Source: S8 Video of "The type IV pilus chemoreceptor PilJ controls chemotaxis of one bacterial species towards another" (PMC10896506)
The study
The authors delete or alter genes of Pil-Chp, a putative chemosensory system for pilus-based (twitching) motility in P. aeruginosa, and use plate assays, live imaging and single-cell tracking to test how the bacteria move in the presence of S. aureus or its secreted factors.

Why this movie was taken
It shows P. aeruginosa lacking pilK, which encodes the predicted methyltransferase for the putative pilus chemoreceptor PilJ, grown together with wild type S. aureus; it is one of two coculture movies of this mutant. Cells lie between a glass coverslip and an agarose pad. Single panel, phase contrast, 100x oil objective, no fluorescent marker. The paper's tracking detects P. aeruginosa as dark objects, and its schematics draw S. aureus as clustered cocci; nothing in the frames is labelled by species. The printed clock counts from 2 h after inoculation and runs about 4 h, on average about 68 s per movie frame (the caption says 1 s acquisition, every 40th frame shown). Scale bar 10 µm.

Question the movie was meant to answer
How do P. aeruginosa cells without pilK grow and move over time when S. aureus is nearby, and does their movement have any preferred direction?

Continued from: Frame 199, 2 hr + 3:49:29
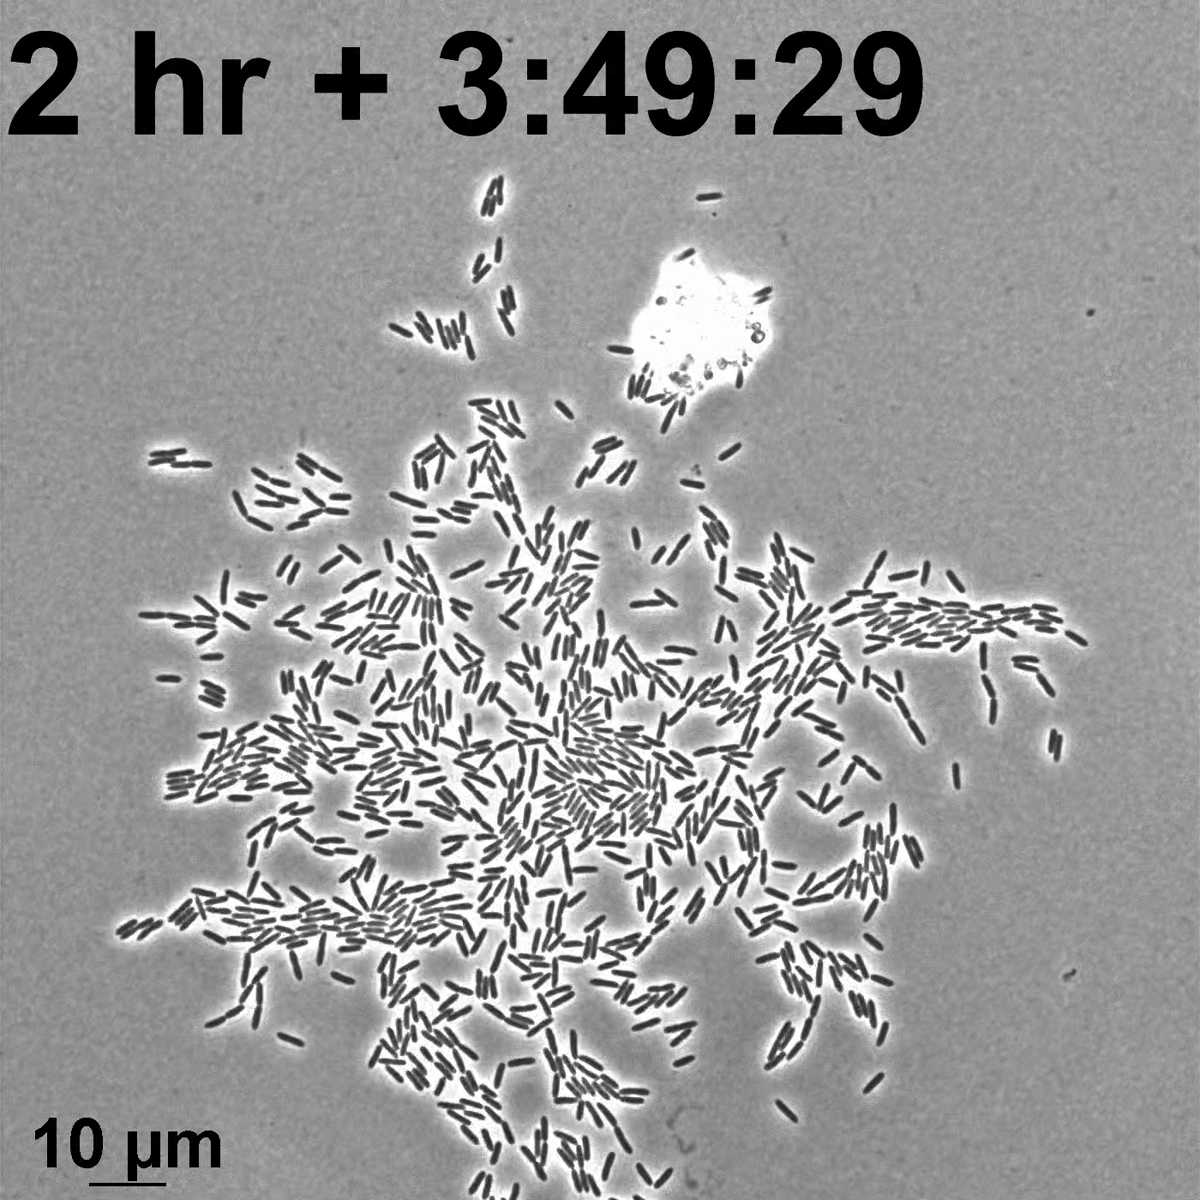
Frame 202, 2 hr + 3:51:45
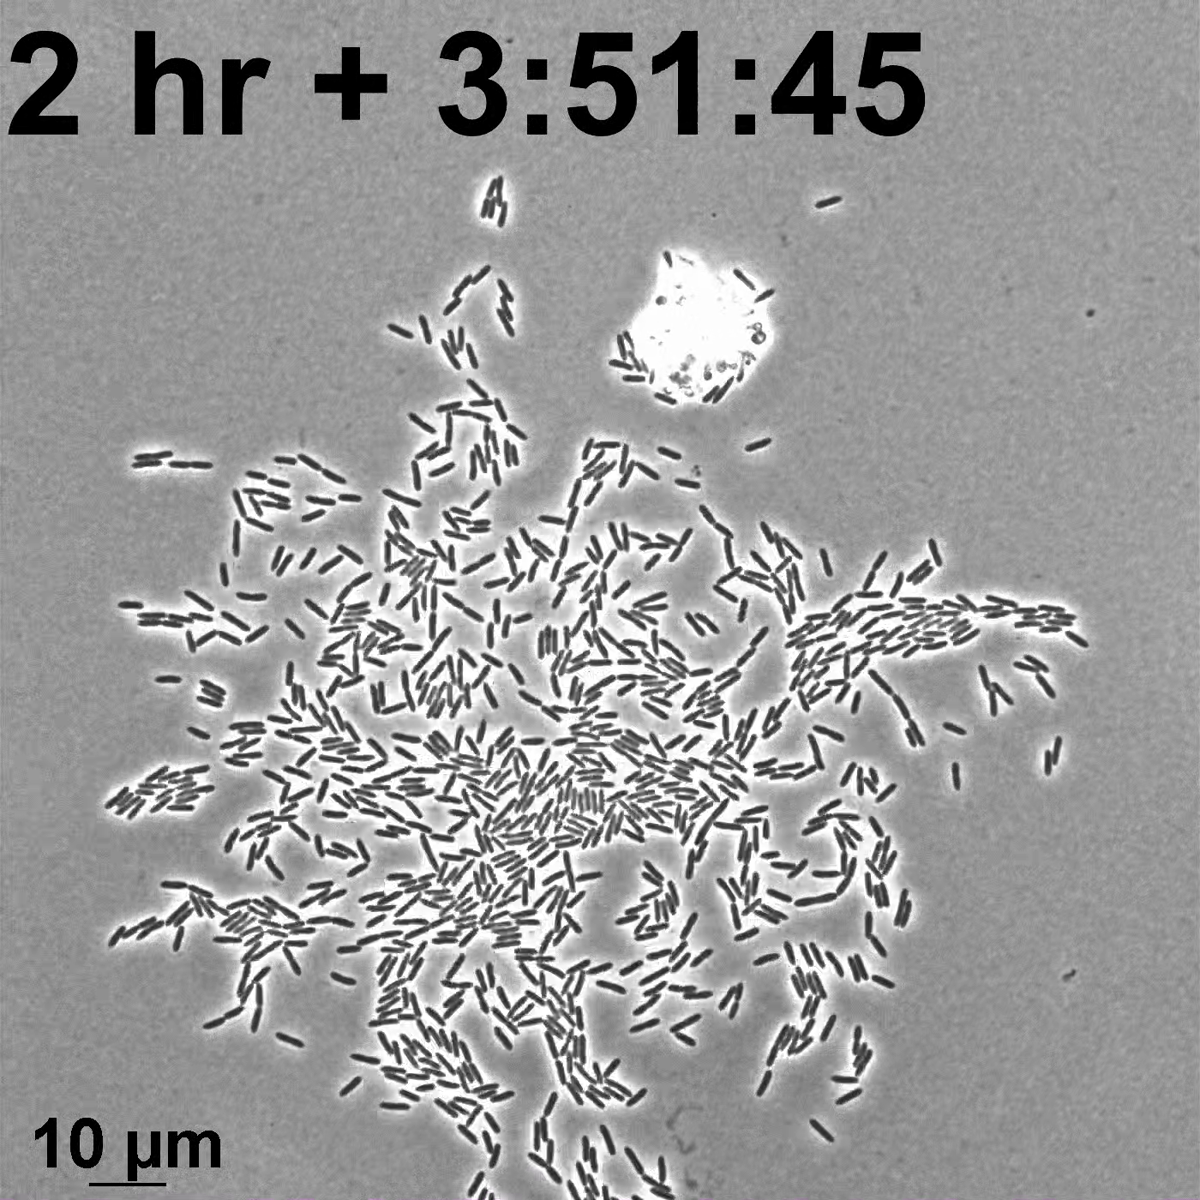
Rods lacking PilK stay gathered around *S. aureus*, but their number levels off at about a dozen while their positions keep changing. Some of the near-edge group now lie along the side flank, while two others sit some 7 µm along the rim in the opposite direction. Fewer rods point a pole inward. This fits pili pulling loosely adherent cells around the cluster's edge; no deep penetration is visible.

The rod that curved past the far side travels roughly 16 µm in two minutes, mostly in the first 90 seconds, and ends about twice as far from the cluster. That weakens my reading of its turn as possible sensing.

A stream from the interior reaches the small raft facing *S. aureus* within about 45 seconds, roughly doubling it to about ten rods, some 8 to 10 µm from the cluster. Elsewhere, a raft breaks off and advances about 7 µm away. Accumulation near *S. aureus* therefore persists alongside spreading, so weak attraction remains possible but unproven.

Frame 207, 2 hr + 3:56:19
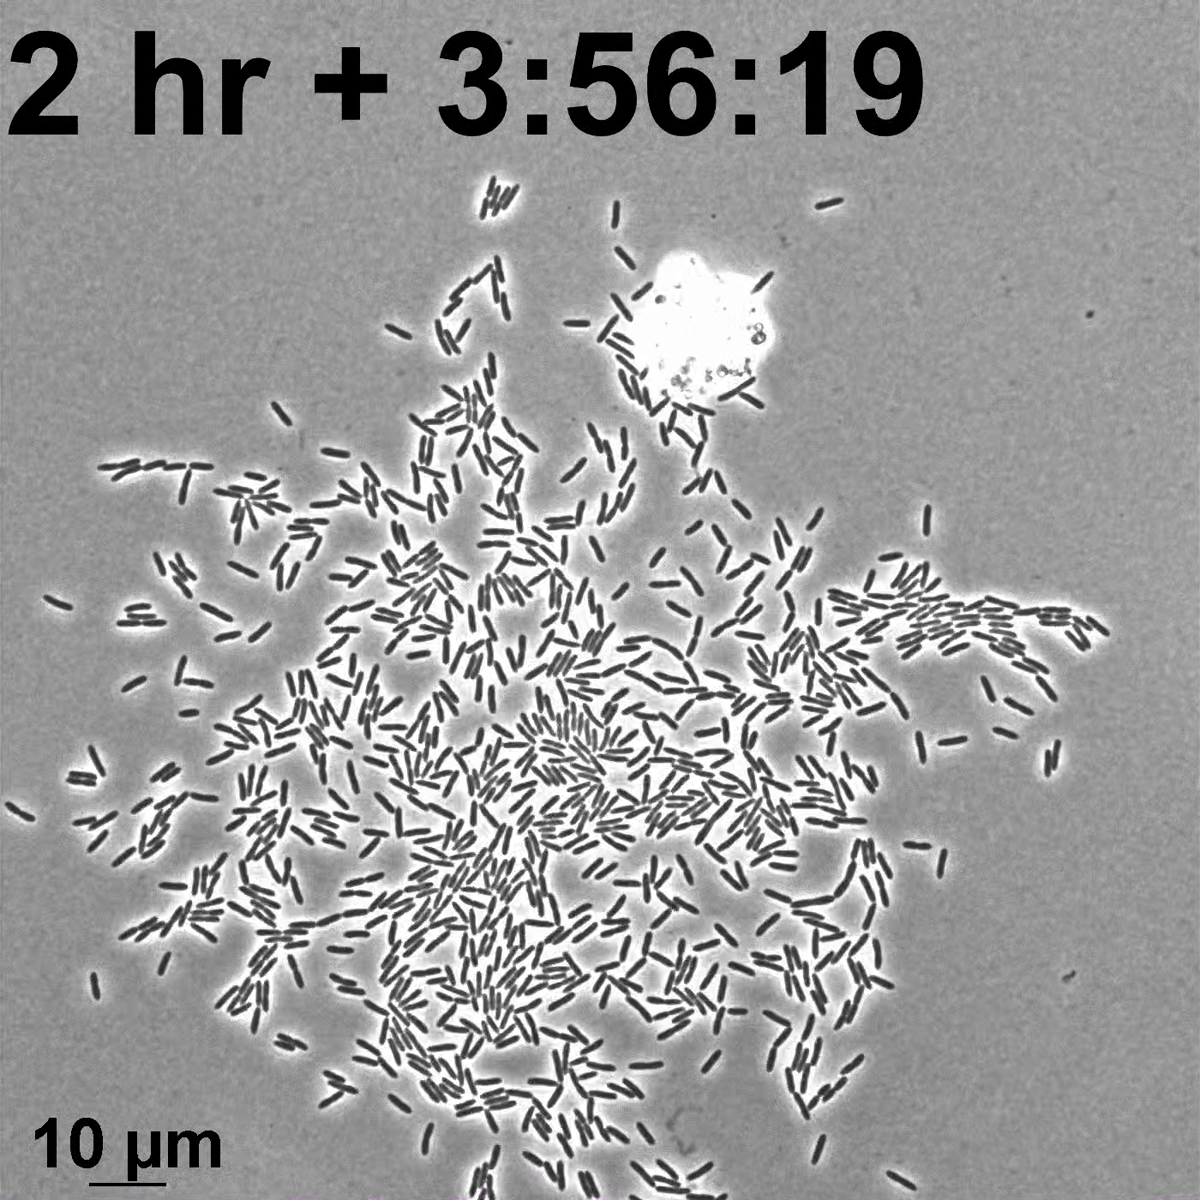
Recruitment to *S. aureus* has resumed, as the *pilK* mutant's expanding front also advances on other sides. The small raft facing the cluster stretches into a stream that reaches the near edge by about 3:54:46. Its rods then seem to spread along the rim, crossing 8 to 10 µm in under three minutes, so pili are probably pulling them. About 15 rods now touch the cluster, up from a dozen, and a loose chain trails back toward the network, so the last count was a pause, not a plateau.

Contact still does not hold every rod. By 3:53:14 two rods lie off the side flank, and two remain 5 to 9 µm out at the end. The rod that had curved past the far side barely moves.

Meanwhile a raft facing away frays and a single rod travels about 12 µm outward, while dense interior patches realign within a minute. Rods become denser on the *S. aureus* side, but still cover less of the ground there than on several other sides at the same distance from where the colony began. Local recruitment fits weak sensing, but a general outward spread with crowding and adhesion could produce it too. The cluster shows no clear damage.

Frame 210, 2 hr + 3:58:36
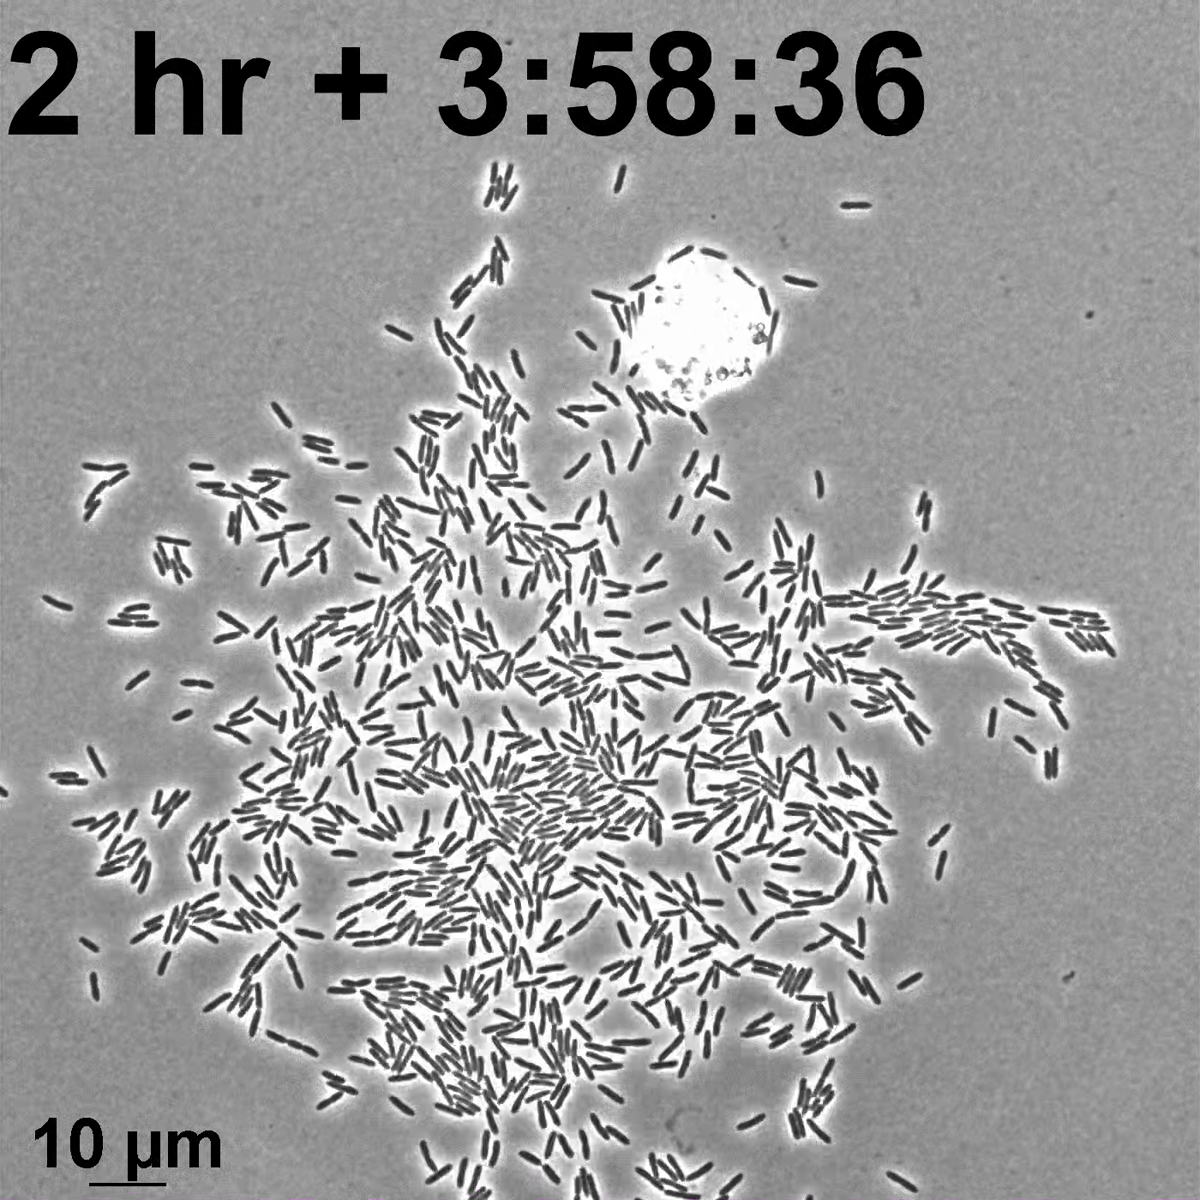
Rods lacking PilK now wrap around most of *S. aureus* instead of crowding its near side. About 15 still touch the cluster, but six lie along the upper and far rim, where only one or two lay before, and most reach these places within the last 90 seconds. Two probably slid some 8 µm up from the lower flank, which is now nearly bare, and others came over the top. Lying along the edge suggests that pilus pulls guide rods around a boundary of cocci they do not visibly enter.

The loose chain behind them breaks, but rods from the neighbouring short arm appear to move up beside the near flank, so supply continues. Contact still turns over: a rod on the upper far side swings off and ends about 3 µm out, and two lone rods move 3 to 5 µm farther away.

Elsewhere, an outward-facing string breaks up and dense interior patches realign within a minute. Retention and local recruitment fit partial sensing without PilK, but adhesion and edge-following could also keep rods here.

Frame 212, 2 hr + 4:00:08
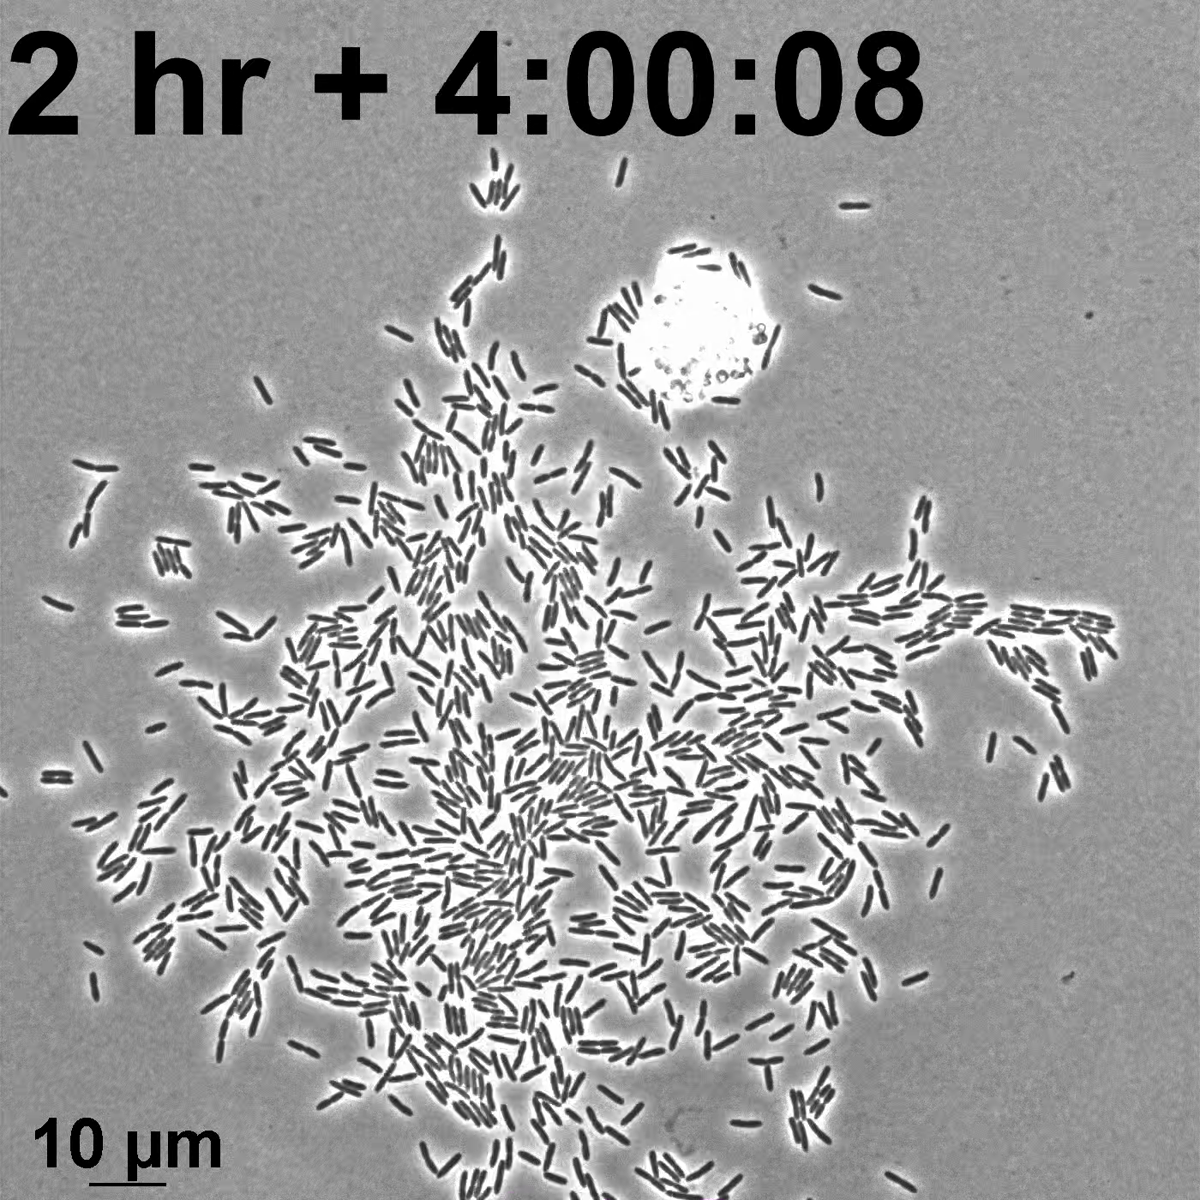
Rods without PilK keep circulating around *S. aureus* rather than settling. The number touching the cluster stays roughly level at 15 to 18, but the group shifts within 92 seconds. One rod appears about 5 µm along the nearly bare lower flank, probably having slid there from the near edge. Rods on the upper rim bunch side by side, and others line up on the near flank with a pole inward. Such fast changes again suggest pilus pulls on loosely adherent cells. One upper rod now lies inside the bright rim, but may be above or below the cocci, so invasion remains unproven.

Supply thins: rods trailing behind the lower near edge are gone, leaving a gap of several µm, while a lone rod moves about 4 µm away from the cluster. The outer-bend arm barely advances as interior streams realign.

Overall, the mutant grows, twitches in many directions, then gathers locally on *S. aureus*. But its front has spread roughly as far on most other sides, and the ground ringing *S. aureus* holds no more rods than the busiest equally distant ground elsewhere; only the cluster's far side, where rods hug the rim, looks enriched. Rods can therefore find and line *S. aureus* without PilK, but encounter, adhesion and edge-following explain this about as well as partial attraction.

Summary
*P. aeruginosa* under agarose spreads in two ways: dividing rods push their neighbours, and type IV pili extend, grip and retract to pull cells. Pil-Chp signalling is thought to tune the pili, with PilK predicted to adjust PilJ sensitivity by methylation.

Without PilK, 15 to 18 rods first grew as a cohesive bundle about 50 µm from *S. aureus*, doubling in area about every 35 minutes and lengthening toward and away from it until about 2:22. Brief jerks at both tips (1:20 to 1:24 and 1:43) suggest pili were already pulling. The edge then frayed into rafts (2:35:59), and from about 2:38 a detached raft crossed open surface, a movement growth cannot explain and pili probably drove. Streams broke, rejoined and spread on all sides, turning the bundle into a network of several hundred rods.

One rod touched *S. aureus* by 3:22:48. About eight touched it by 3:46:26, mostly arriving within 90 seconds, and 15 to 18 by 4:00:08, lining and circulating around the rim. The *S. aureus* cluster widened from about 10 to 17 to 19 µm without clear damage; rods at its rim blur the final outline.

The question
The movie answers partly. Rods without *pilK* clearly grow and move, first as a group (0:00:41 to about 2:22), then as rafts and single cells. Movement of the population has no clear preferred direction: at 2:35:59 and 3:23:35 arms point many ways, the longest miss *S. aureus*, and by 4:00:08 fronts lie roughly 55 to 75 µm out on most sides, with rods no denser on the *S. aureus* side. Late in the movie, rods gather on *S. aureus* (3:46:26 to 4:00:08) and some turn back or arrive as a stream. That allows weak short-range attraction, but the ring around the cluster holds no more rods than the busiest equally distant ground elsewhere, so chance encounter followed by adhesion or edge-following could suffice.

In the wild-type coculture (S2 Video), by contrast, a tight raft extends a tip toward *S. aureus* and its rods line the whole rim while few wander elsewhere. One movie of each cannot measure the deficit; tracked headings from many fields would.

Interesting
1. The bundle breaks up late and fairly abruptly, after about 2:22 on this clock, or 4:22 after inoculation. *S. aureus* is not needed: the same mutant alone (S6 Video) frays by about 4:05 after inoculation and sheds rods in many directions by about 5:00, while wild type alone (S1 Video) stays mostly packed. Loss of PilK, crowding or surface adaptation could set the timing. In the other coculture of this mutant (S7 Video), however, the colony stays packed until it grows into *S. aureus*, so the cause of this split behaviour is open. Image piliation and a cAMP reporter in both kinds of colony.

2. Rods line and slide around the *S. aureus* rim with little visible entry (3:49:29 to 4:00:08). I am fairly confident of the edge-following. Wild-type rods also line the rim without visible entry soon after contact (S2 Video), so this need not be a PilK defect; wild type surrounds *S. aureus* first and enters later, and entry depends on pili [PMC6910820, PMC11389416]. The bright halo hides depth. Use two fluorescent strains in confocal imaging for longer, and inert beads of similar size.

3. The first visitor apparently divided at the cluster (about 3:31), and one sister left while the other apparently stayed. Unequal inheritance of pilus machinery or second messengers could produce this, as could unequal adhesion. Confidence is low from one lineage. Track many divisions with labelled pili and a cAMP reporter, near and far from *S. aureus*.

